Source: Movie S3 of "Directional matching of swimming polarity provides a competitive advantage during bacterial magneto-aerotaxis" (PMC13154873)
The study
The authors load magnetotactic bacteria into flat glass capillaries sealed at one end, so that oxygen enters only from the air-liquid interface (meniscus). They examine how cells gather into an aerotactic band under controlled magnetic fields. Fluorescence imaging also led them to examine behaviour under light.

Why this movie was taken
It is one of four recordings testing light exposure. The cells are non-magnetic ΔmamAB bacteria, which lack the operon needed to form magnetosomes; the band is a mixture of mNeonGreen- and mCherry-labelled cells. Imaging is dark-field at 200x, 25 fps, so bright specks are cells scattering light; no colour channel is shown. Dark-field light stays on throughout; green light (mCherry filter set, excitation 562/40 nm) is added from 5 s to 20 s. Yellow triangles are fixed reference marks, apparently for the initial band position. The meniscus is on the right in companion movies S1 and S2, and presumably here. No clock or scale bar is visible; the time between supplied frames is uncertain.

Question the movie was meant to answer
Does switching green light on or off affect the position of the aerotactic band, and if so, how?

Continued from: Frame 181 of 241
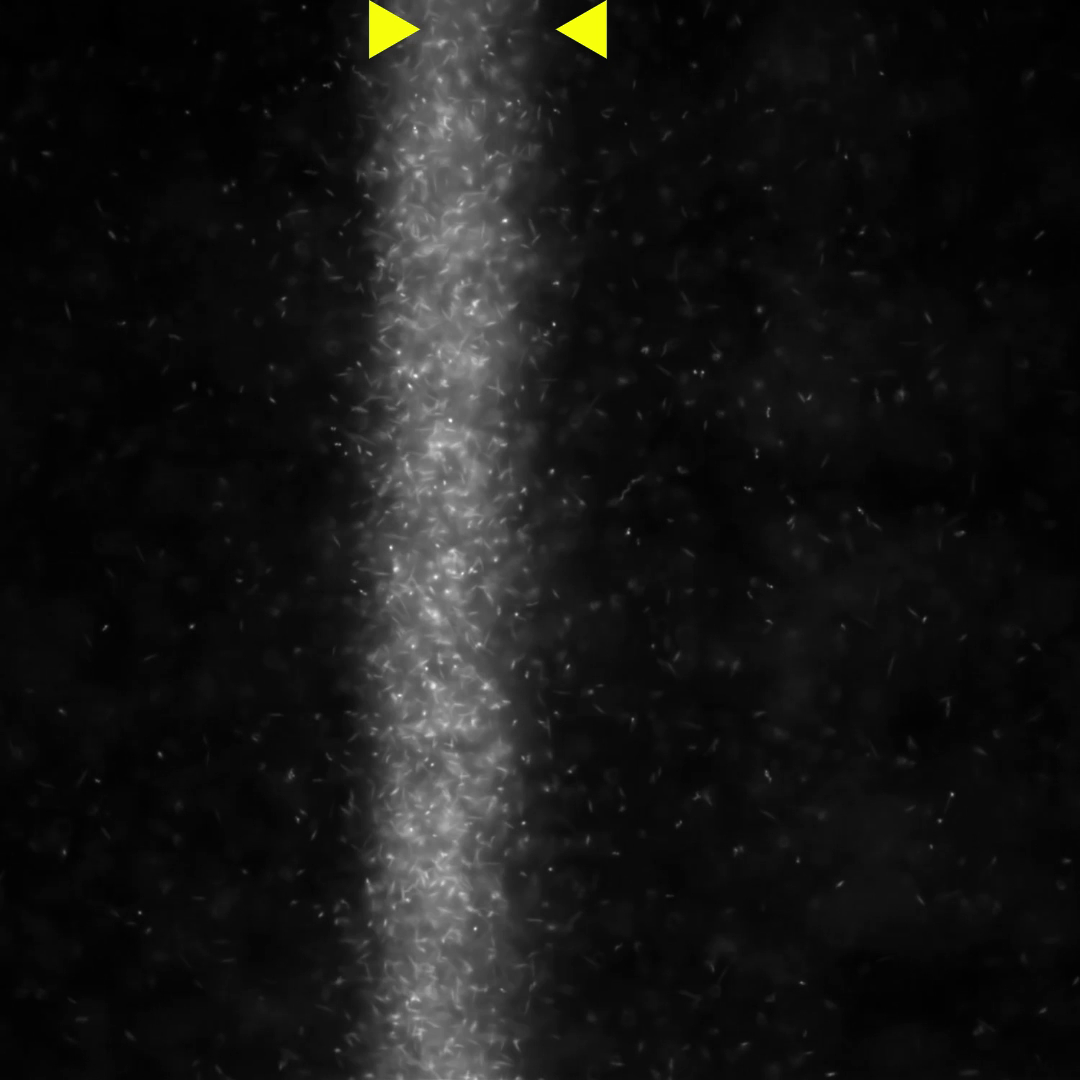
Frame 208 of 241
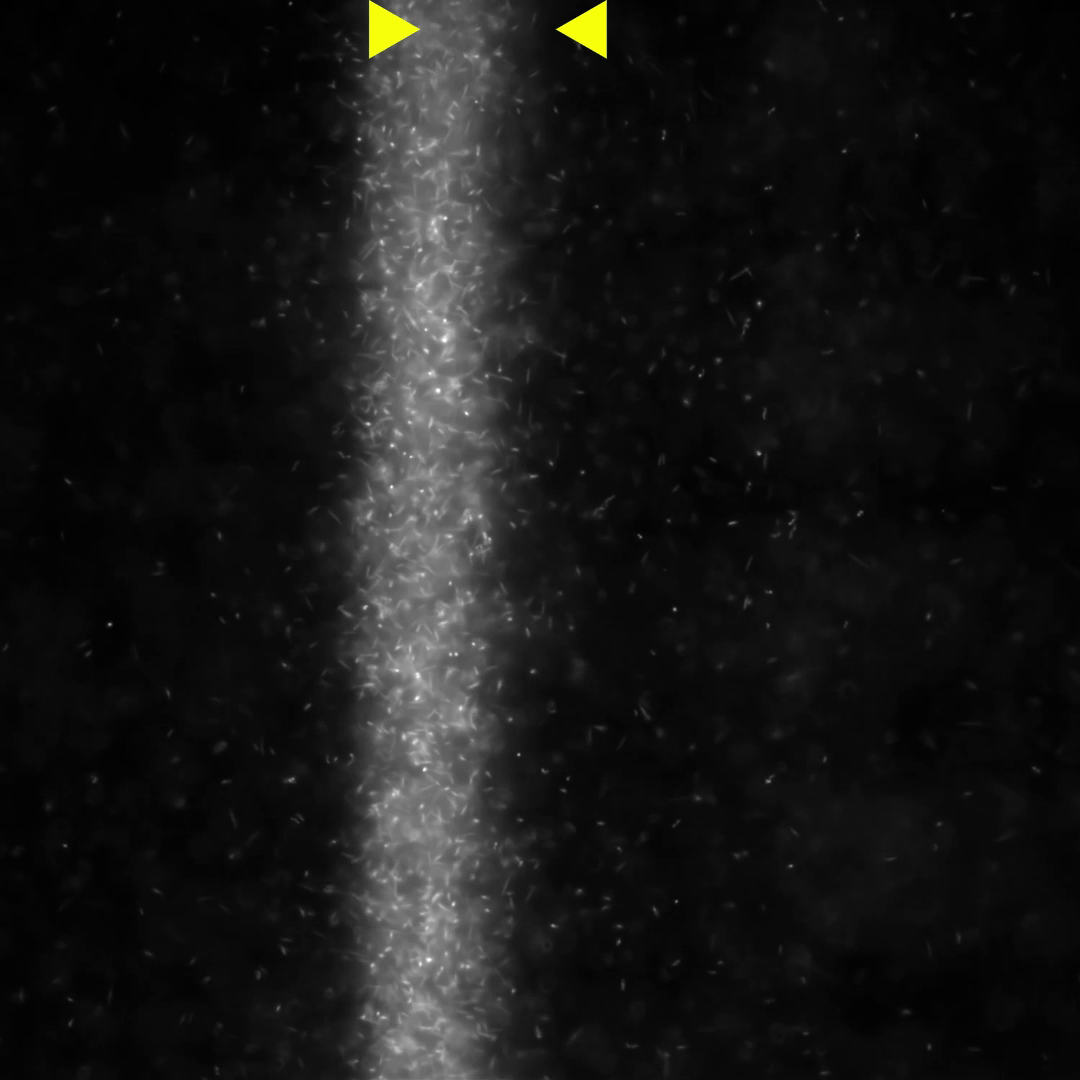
The band is still creeping away from the presumed meniscus, by roughly a seventh of its width over about 4.5 s, and shows no return about 14 s after green light ended. It remains compact, with cells pointing in many directions and changing places, so aerotactic trapping still works while the trapped population moves.

The pace is similar to before and the movement is gradual. That fits poorly with a brief switch-off response, though falling respiration could still let oxygen, and the cells, move deeper. The flank nearer the meniscus moves somewhat more than the far flank, so the band is tightening again after its earlier broadening.

The chain or filament beside the band advances toward it again, by more than the band moves, and also shifts along the band's length. Its stop-and-go course does not match the band's steady one, so it is probably swimming weakly or drifting on its own. Non-swimming cells nearby show almost none of the band's motion, so weak bulk flow is not the favoured explanation. Without an unlit control, the drift cannot be assigned to light.

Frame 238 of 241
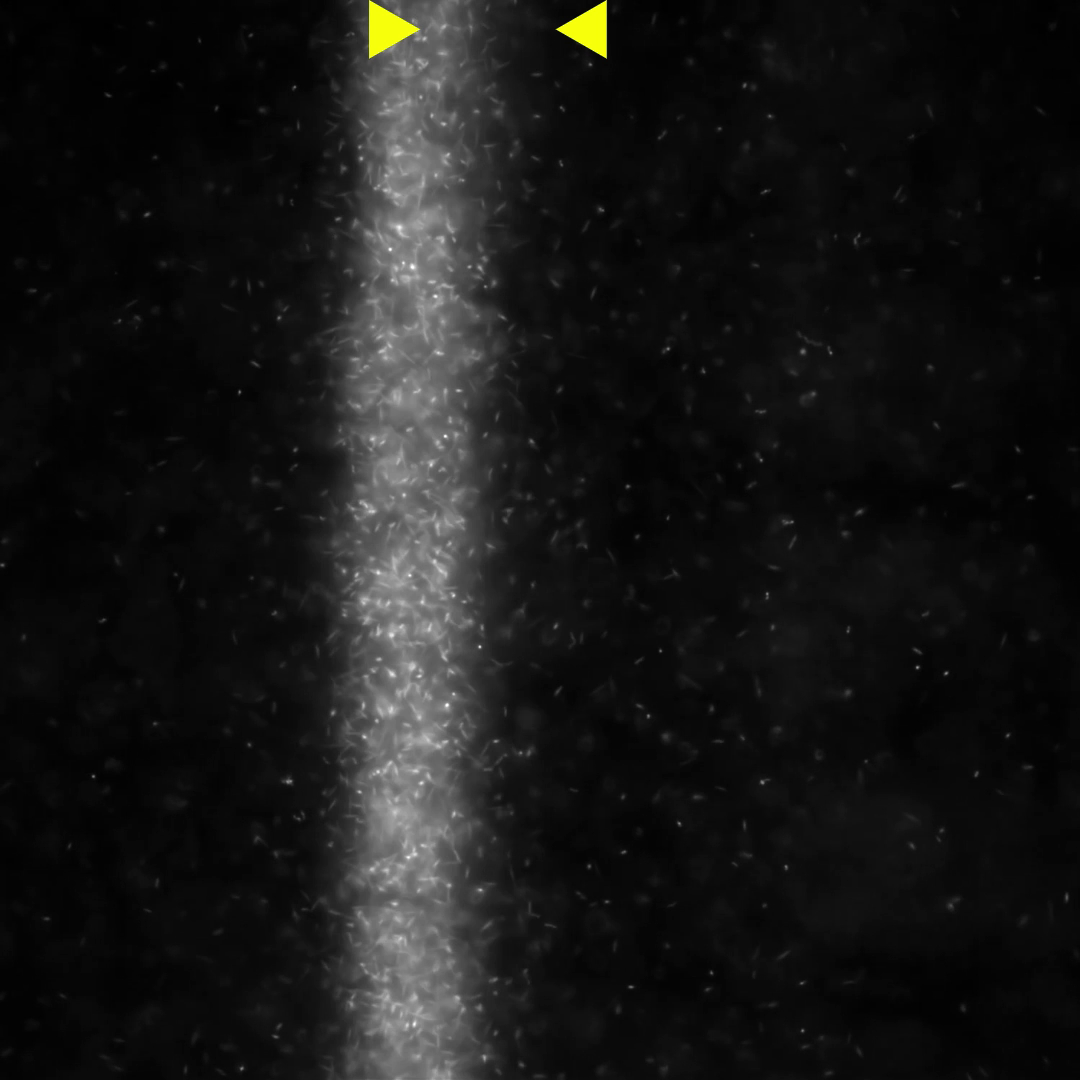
The band keeps drifting away from the presumed meniscus, moving roughly another eighth of its width in about 5 s, about a quarter slower than in the previous interval. It is still compact, so aerotaxis keeps recapturing cells as the zone moves. Nearly 20 s after green light ended, it sits about two-thirds of a band width from the middle of the reference marks and shows no return.

Judged from typical cell length, the band is moving only about 1 µm per second, whereas this species swims at about 16–22 µm per second near a band in other work [PMC4077765]. They can easily keep pace, so what sets the rate is probably a shifting oxygen profile, not swimming ability. In a published model, changing oxygen consumption had the largest effect on band movement [PMC4077765], so reduced respiration is a plausible cause, but oxygen is not measured here.

Non-swimming cells outside the band still do not travel with it, which argues against flow at this depth.

Overall, switching green light on was followed by only a small move toward the presumed meniscus, and switching it off caused no abrupt jump. The later drift is larger and follows switch-off, but cannot be firmly attributed to it from this movie.

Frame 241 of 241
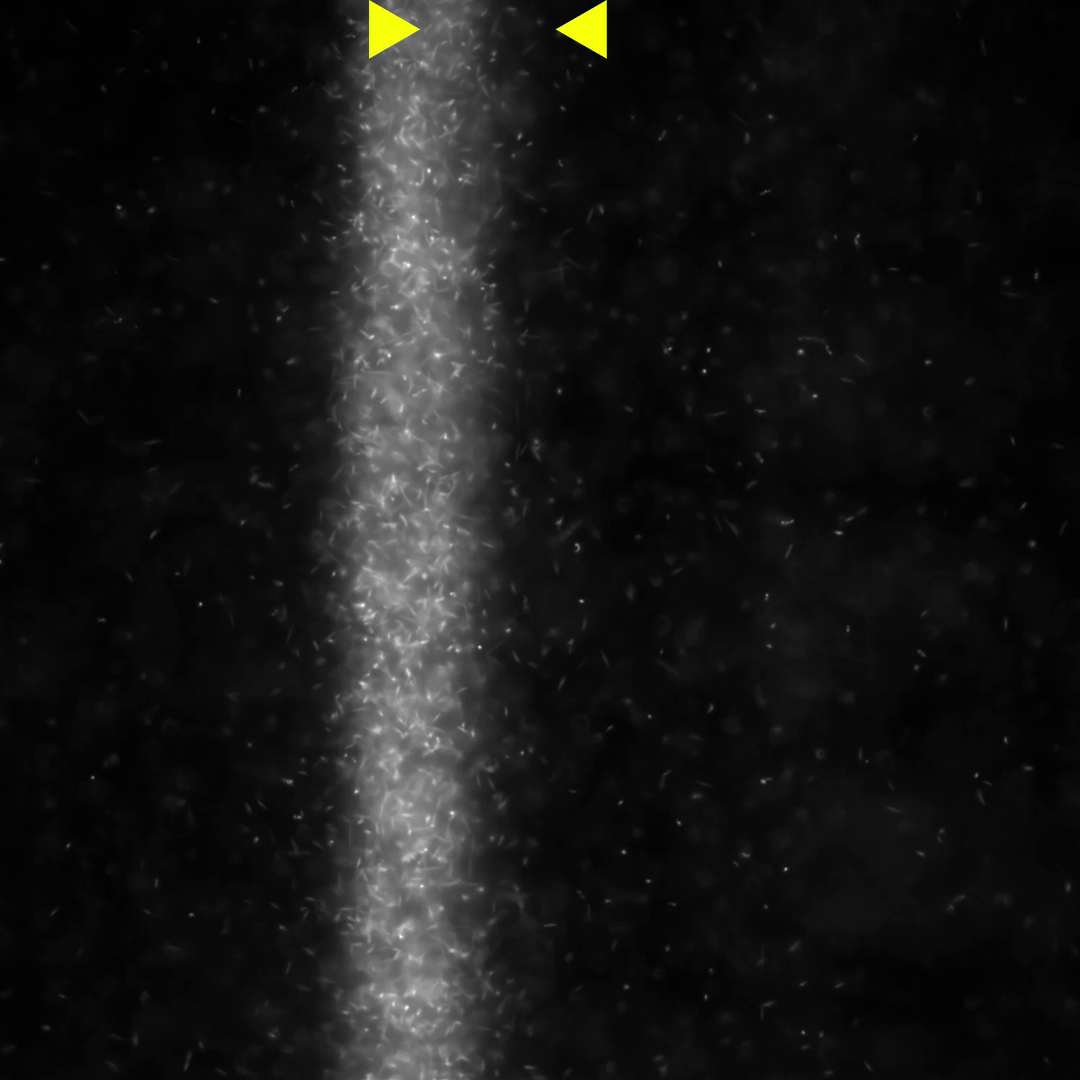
The band does not measurably move over this last interval, about half a second if the earlier timing estimate holds. At the slow drift seen before, the expected shift would be smaller than the unevenness of its flanks, so this does not show that the drift has stopped.

The cells themselves have largely rearranged within the band, while several outside it, probably not swimming, stay nearly in place. At the 16–22 µm per second measured for this species near a band [PMC4077765], a cell could cross about a quarter of the band in this time. Individual positions therefore turn over much faster than the population shifts, as expected if reversals continually return cells to a preferred oxygen zone.

The recording ends with a compact band displaced away from the presumed meniscus. Aerotactic trapping has evidently survived both light transitions. The late displacement probably reflects a shifting oxygen zone, but whether light-related respiration or another slow change caused it remains unresolved.

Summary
*M. gryphiswaldense* forms an aerotactic band where oxygen supplied through the meniscus and oxygen consumed by respiration give a preferred low level. In known work, chemoreceptor signalling triggers swimming reversals when oxygen becomes too high or too low. Here the ΔmamAB cells, lacking magnetosomes, stay trapped in one compact band throughout. They point in many directions and constantly change places, so the band is probably maintained by swimming and turning back.

Times assume about six frames per second, inferred from the light label. In the dark-field baseline (0–5 s) the band creeps away from the presumed meniscus by a twentieth of its width. Under green light (5–20 s) it reverses and moves toward the meniscus by about a tenth of its width over 10 s, levels off, then slips back slightly while widening by about 6%. After switch-off it accelerates away from the meniscus, fastest at about 25 s, then creeps on at roughly 1 µm per second and slows a little. It ends at about 40 s displaced by about 0.6 of its width from the start. Swimming and trapping survive, so the retained population probably follows a moving oxygen zone.

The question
The movie answers partly. Switching green light on causes no strong shift. The small move toward the meniscus starts within a second or two (frames 31, 61 and 91), but is hardly larger than the wandering of unlit bands here and in the companion recordings. Under blue light, the same strain's band spreads and moves more than two band widths in the same 15 s, so a response of that kind would have been obvious. Switching green light off causes no abrupt jump, but a sustained movement away from the meniscus follows (frames 151, 208 and 241). It is several times faster than the baseline creep, and the band also returns in this direction after blue light. A delayed switch-off effect, for example through reduced respiration, is therefore plausible. It is not proved: a slight retreat began before the light ended, the band passes its starting position without settling, and there is no equally long unlit control. The authors' legend likewise reports no detectable response on activation and a slight shift when the light was switched off.

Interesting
1. *Non-swimming cells do not travel with the band.* Slowly jittering cells on both sides show little common motion while the band slides away, which argues against bulk flow or stage drift; the sealed capillary end also leaves little room for net flow. A long, wavy chain or filamentous cell approaches the band intermittently from frame 1 onward, even when the band moves toward it, so it is a poor flow marker. Confidence is moderate, because flow at other depths is not tested. Inert beads imaged through depth would settle it.

2. *A looser flank on the presumed meniscus side.* The signal beyond the band edge is consistently higher there than on the low-oxygen side, before, during and after light, so this is a steady feature and not a light response. Reversals might be less prompt in oxygen-rich water, faster swimming there might carry cells farther, or out-of-focus cells may contribute. Measure speed and reversals on each side.

3. *The band broadens and tightens again.* It widens from about 10 s after light onset, by roughly 15% at most, and narrows again late in the drift, without loss of focus. A temporarily shallower oxygen gradient could do this, but that is a guess. Oxygen imaging, repeated light steps and an equally long unlit recording would separate the causes.

